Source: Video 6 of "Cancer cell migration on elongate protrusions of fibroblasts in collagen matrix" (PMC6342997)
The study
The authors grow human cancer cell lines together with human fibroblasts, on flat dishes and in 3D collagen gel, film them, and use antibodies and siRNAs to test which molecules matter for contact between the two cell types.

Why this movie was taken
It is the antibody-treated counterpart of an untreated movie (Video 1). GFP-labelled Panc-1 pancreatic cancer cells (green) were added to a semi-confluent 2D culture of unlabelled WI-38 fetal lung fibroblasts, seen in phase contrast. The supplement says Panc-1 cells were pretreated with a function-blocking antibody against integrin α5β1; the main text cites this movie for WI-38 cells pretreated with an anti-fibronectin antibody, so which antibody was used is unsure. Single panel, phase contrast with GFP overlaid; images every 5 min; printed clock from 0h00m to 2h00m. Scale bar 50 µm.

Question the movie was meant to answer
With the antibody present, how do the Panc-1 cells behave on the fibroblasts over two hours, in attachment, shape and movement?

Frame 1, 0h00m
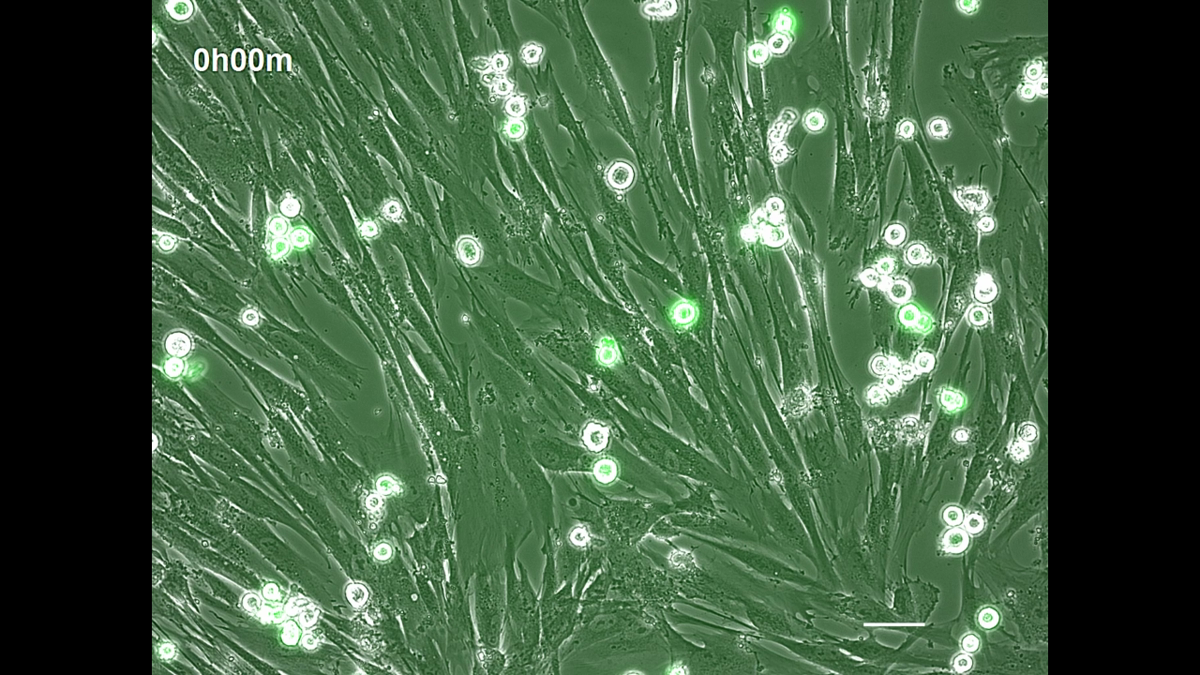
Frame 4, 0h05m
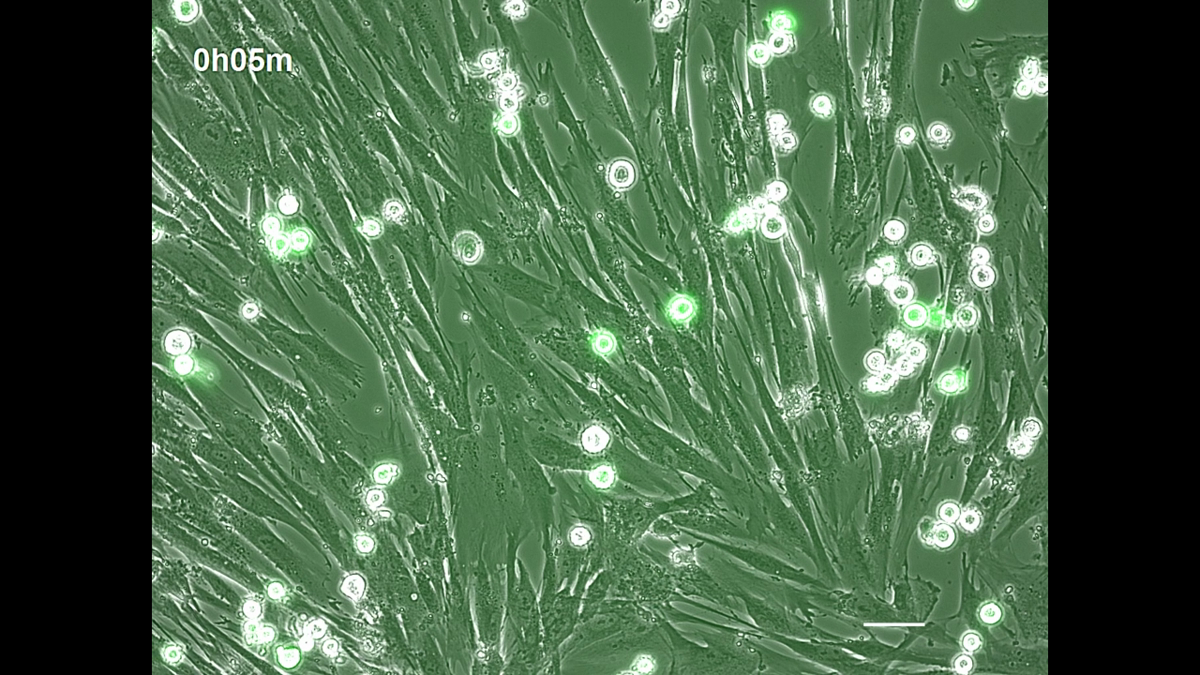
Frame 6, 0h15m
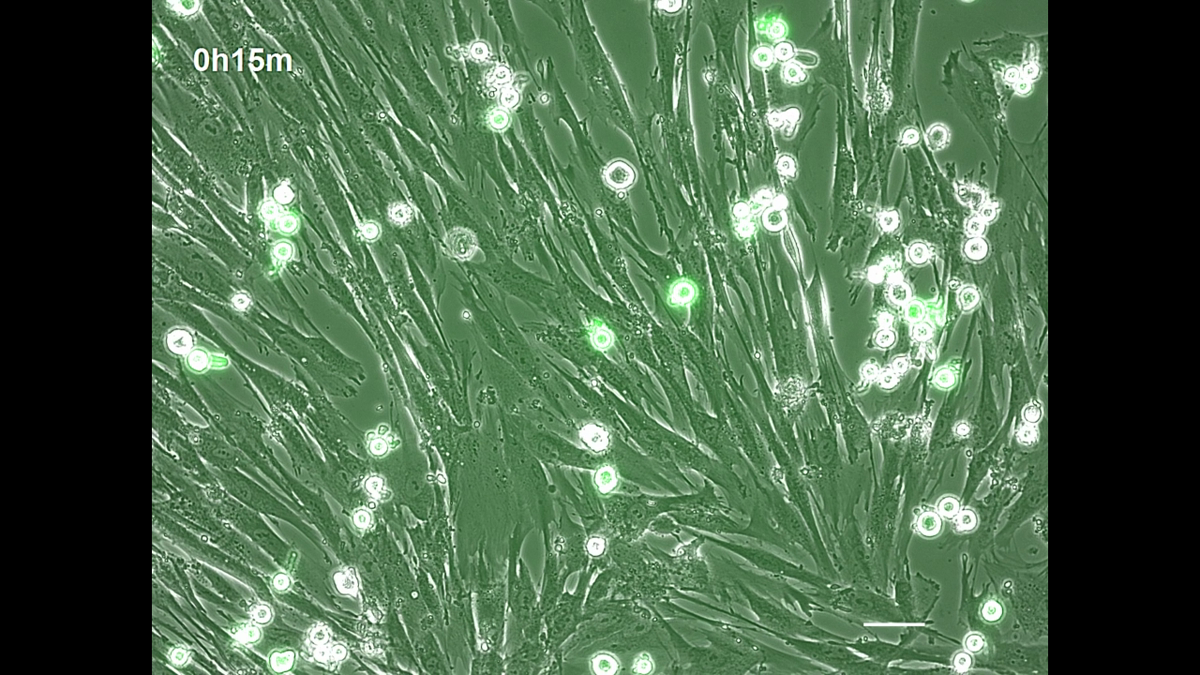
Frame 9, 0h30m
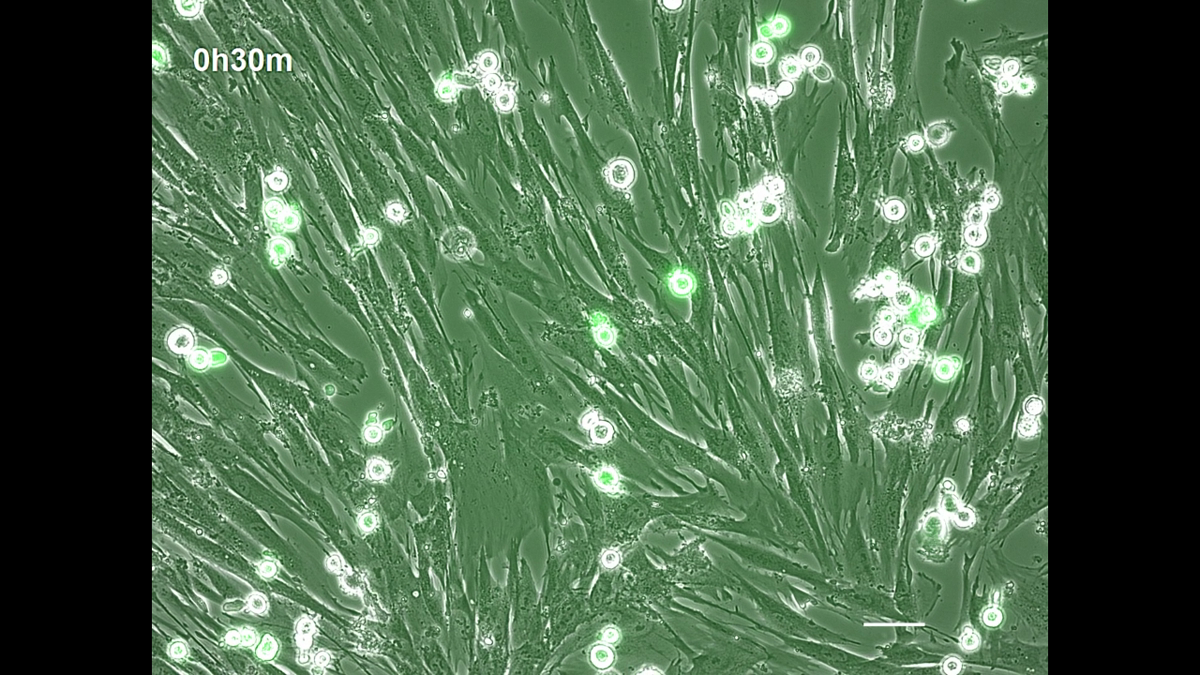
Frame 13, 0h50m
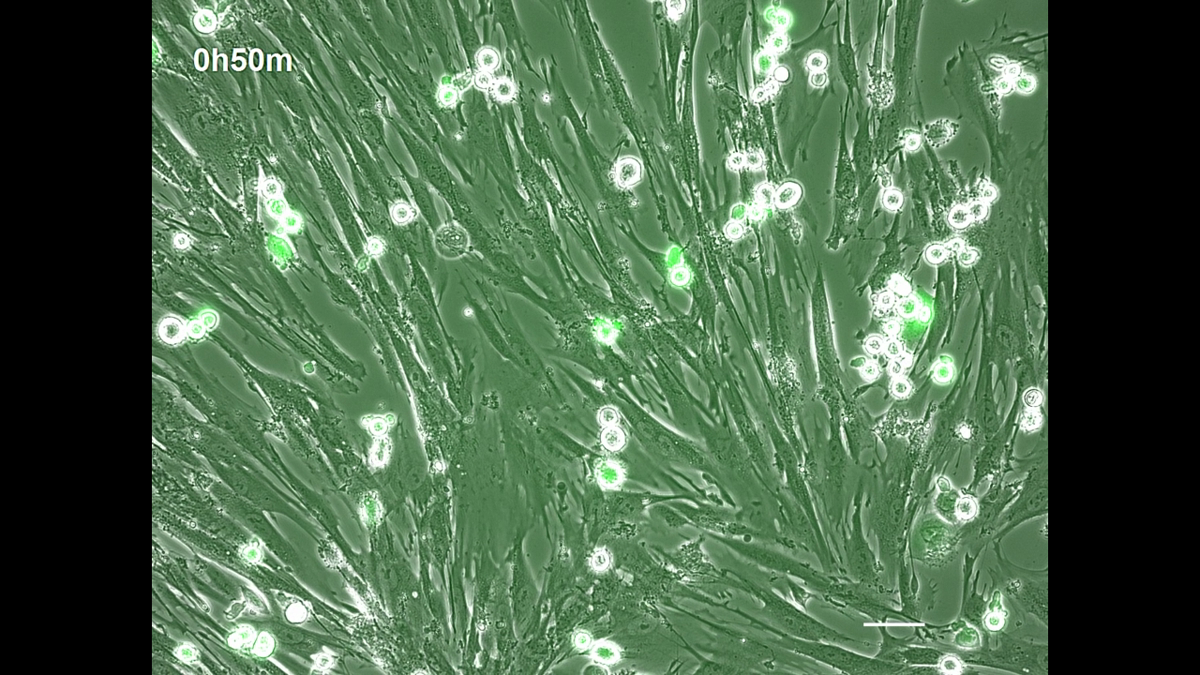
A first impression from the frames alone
A round, unspread cell moves steadily in one direction for about an hour, then stops. Seen: this lone refractile cell shifts a little toward the upper left in almost every image from about 0h05m. By eye it covers roughly 90 µm by about 1h00m, then stays nearly still. It follows the fibroblast axis and never visibly flattens, while neighbouring groups and a fixed speck do not share the displacement. Most other round cells jostle without lasting direction. Inference: this could be low-adhesion amoeboid movement guided by fibroblast grooves, transport on the fibroblast dorsal surface, or slow rolling. The GFP-positive sphere nearby moves the same way, which favours a shared local transport or flow. It qualifies the summary's statement that sustained crawling was not clearly shown.

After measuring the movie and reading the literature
Round cell glides along fibroblasts, then flattens
One small round cell, out of 52 tracked, glided about 95 µm along the fibroblast layer in 65 minutes and stopped when it flattened; what moved it could not be determined.

The missing controls come first. These movies hold no beads, no fixed cells and no inhibitor, and images five minutes apart cannot show blebs, rolling or surface flow. What moved the cell is therefore untested, and the one test I could run, on unselected particles, does not support a shared local transport.

What is seen is firm but single. One of 52 tracked round objects travelled 94-96 µm in 65 minutes, nearly straight (persistence 0.93), against a median of 15 µm and 0.40. It ran within about 10° of the local fibroblast axis, sped up to 2.8 µm/min, then slowed. Drift of about 7 px in total is too small to matter. The first reader said it never flattened. It did: its bright halo collapsed to a textured patch over frames 16-22, and the cell stopped then. Whether it is a Panc-1 cell is unsure, since its green signal is at most weak.

My first draft favoured carriage by the fibroblast surface because two debris particles chosen by eye moved at 135-138°, close to the cell's 134°. An unselected count weakens that. In the box around the path, directed small features go up-left 17 times and down-right 22 times over three overlapping windows; over the whole field the split is also near even. Features where the cell stopped drift down-right. None exceeds 0.89 µm/min, although the search would miss anything above about 1.15. The ring-shaped control particle was recovered, the debris beside the cell was not. A cruder tracker failed its control and gave a similar split. The second cell-and-debris pair, at right, rests on weak matches.

Opposed streaming along the fibres also argues against one current, yet a probable shed bleb went about 174 µm in the cell's direction in bursts of up to 38 µm per image, which neither surface flow nor crawling explains well. I now put self-propelled movement of a loosely attached round cell at 40%, surface carriage at 30%, flow or rolling at 22%.

Neither of 2 comparison movies shows a match, so a link with the antibody is not shown. Figs 4, 5 and S5 report attachment and elongation, not round-cell movement. The nearest opened paper has beads carried on fibroblast lamellipodia at 2.8 µm/min, like the cell's peak speed. What remains is one well-measured track of an ordinary kind. Beads and fixed cells on the same layer, imaged every few seconds, would decide its cause.

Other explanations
Carriage on the fibroblast dorsal surface by rearward flow: 30% (down from 50% in my first draft). For: two hand-picked debris tracks at 138° and 135° against 134°; particles stream along fibre axes (105/122, 104/119, 101/124 directed features within 30° of the axis); published bead speed 46.6 nm/s = 2.8 µm/min equals the cell's peak. Against: unselected features near the path split 17 up-left, 22 down-right; features at the cell's stopping place drift down-right; debris is half as fast; debris A was not recovered automatically; the right-hand debris match is weak (NCC 0.09-0.54) and the right box shows no shared direction. Axis alignment may partly reflect fibre texture.

Local fluid flow or rolling: 22%. For: bleb steps of 18-38 µm per 5 min exceed Brownian motion (about 10 µm rms, my estimate); bleb and cell stop within a few frames of each other. Against: particles move in opposite directions in the same area; the bleb paused at frames 11-13 while the cell was near its fastest.

Movement or reshaping of the fibroblast underneath: 8%. Against: a nearby speck and fibre texture do not move 95 µm.

Drift, splice or focus artefact: under 1%.

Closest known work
Nearest opened: PMC5299216, beads carried rearward on Swiss 3T3 lamellipodia at 46.6 ± 23.3 nm/s, same speed as actin. Same: directed movement on a fibroblast surface at a similar speed. Differs: 1 µm beads near the edge, not a whole cell over 95 µm; and my particle test does not show that carriage moved this cell.
PMC4546468 (opened): colorectal cancer cells elongate and move on contact with fibroblasts; theirs elongate, ours stays round.
PMC2518865 (opened): virus particles carried by retrograde flow along protrusions.
PMC6342997 (source, opened): spread cancer cells migrate on fibroblasts.
PMC13286362 (abstract only): review of amoeboid, low-adhesion cancer cells, the kind this would belong to. PMC10431708 (abstract only): cancer cells guided by fibroblast-deposited tracks.
Left as new: only one further example of a rounded cell moving along fibroblasts, cause unknown.

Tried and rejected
First LoG cell detector: 6 usable tracks, replaced. Template track of the bleb jumped to a speck; replaced by eye-read seeds. Scale-bar search failed once. Optical flow: corner signal contaminated by the cell; cell-free strip about 0 px/frame, which gives no support for surface flow but includes static texture. First unselected particle tracker: failed its positive control (ring C, debris A); its counts, 16 up-left / 20 down-right of 38, also show no shared direction. Second tracker with forward-backward check: recovered ring C, not debris A; search capped near 1.15 µm/min; overlapping windows. Conclusion changed: the shared-transport reading of my first draft rested on debris chosen by eye and is withdrawn as the leading account. Tracker jumps in crowded groups make ranks below the first rough.

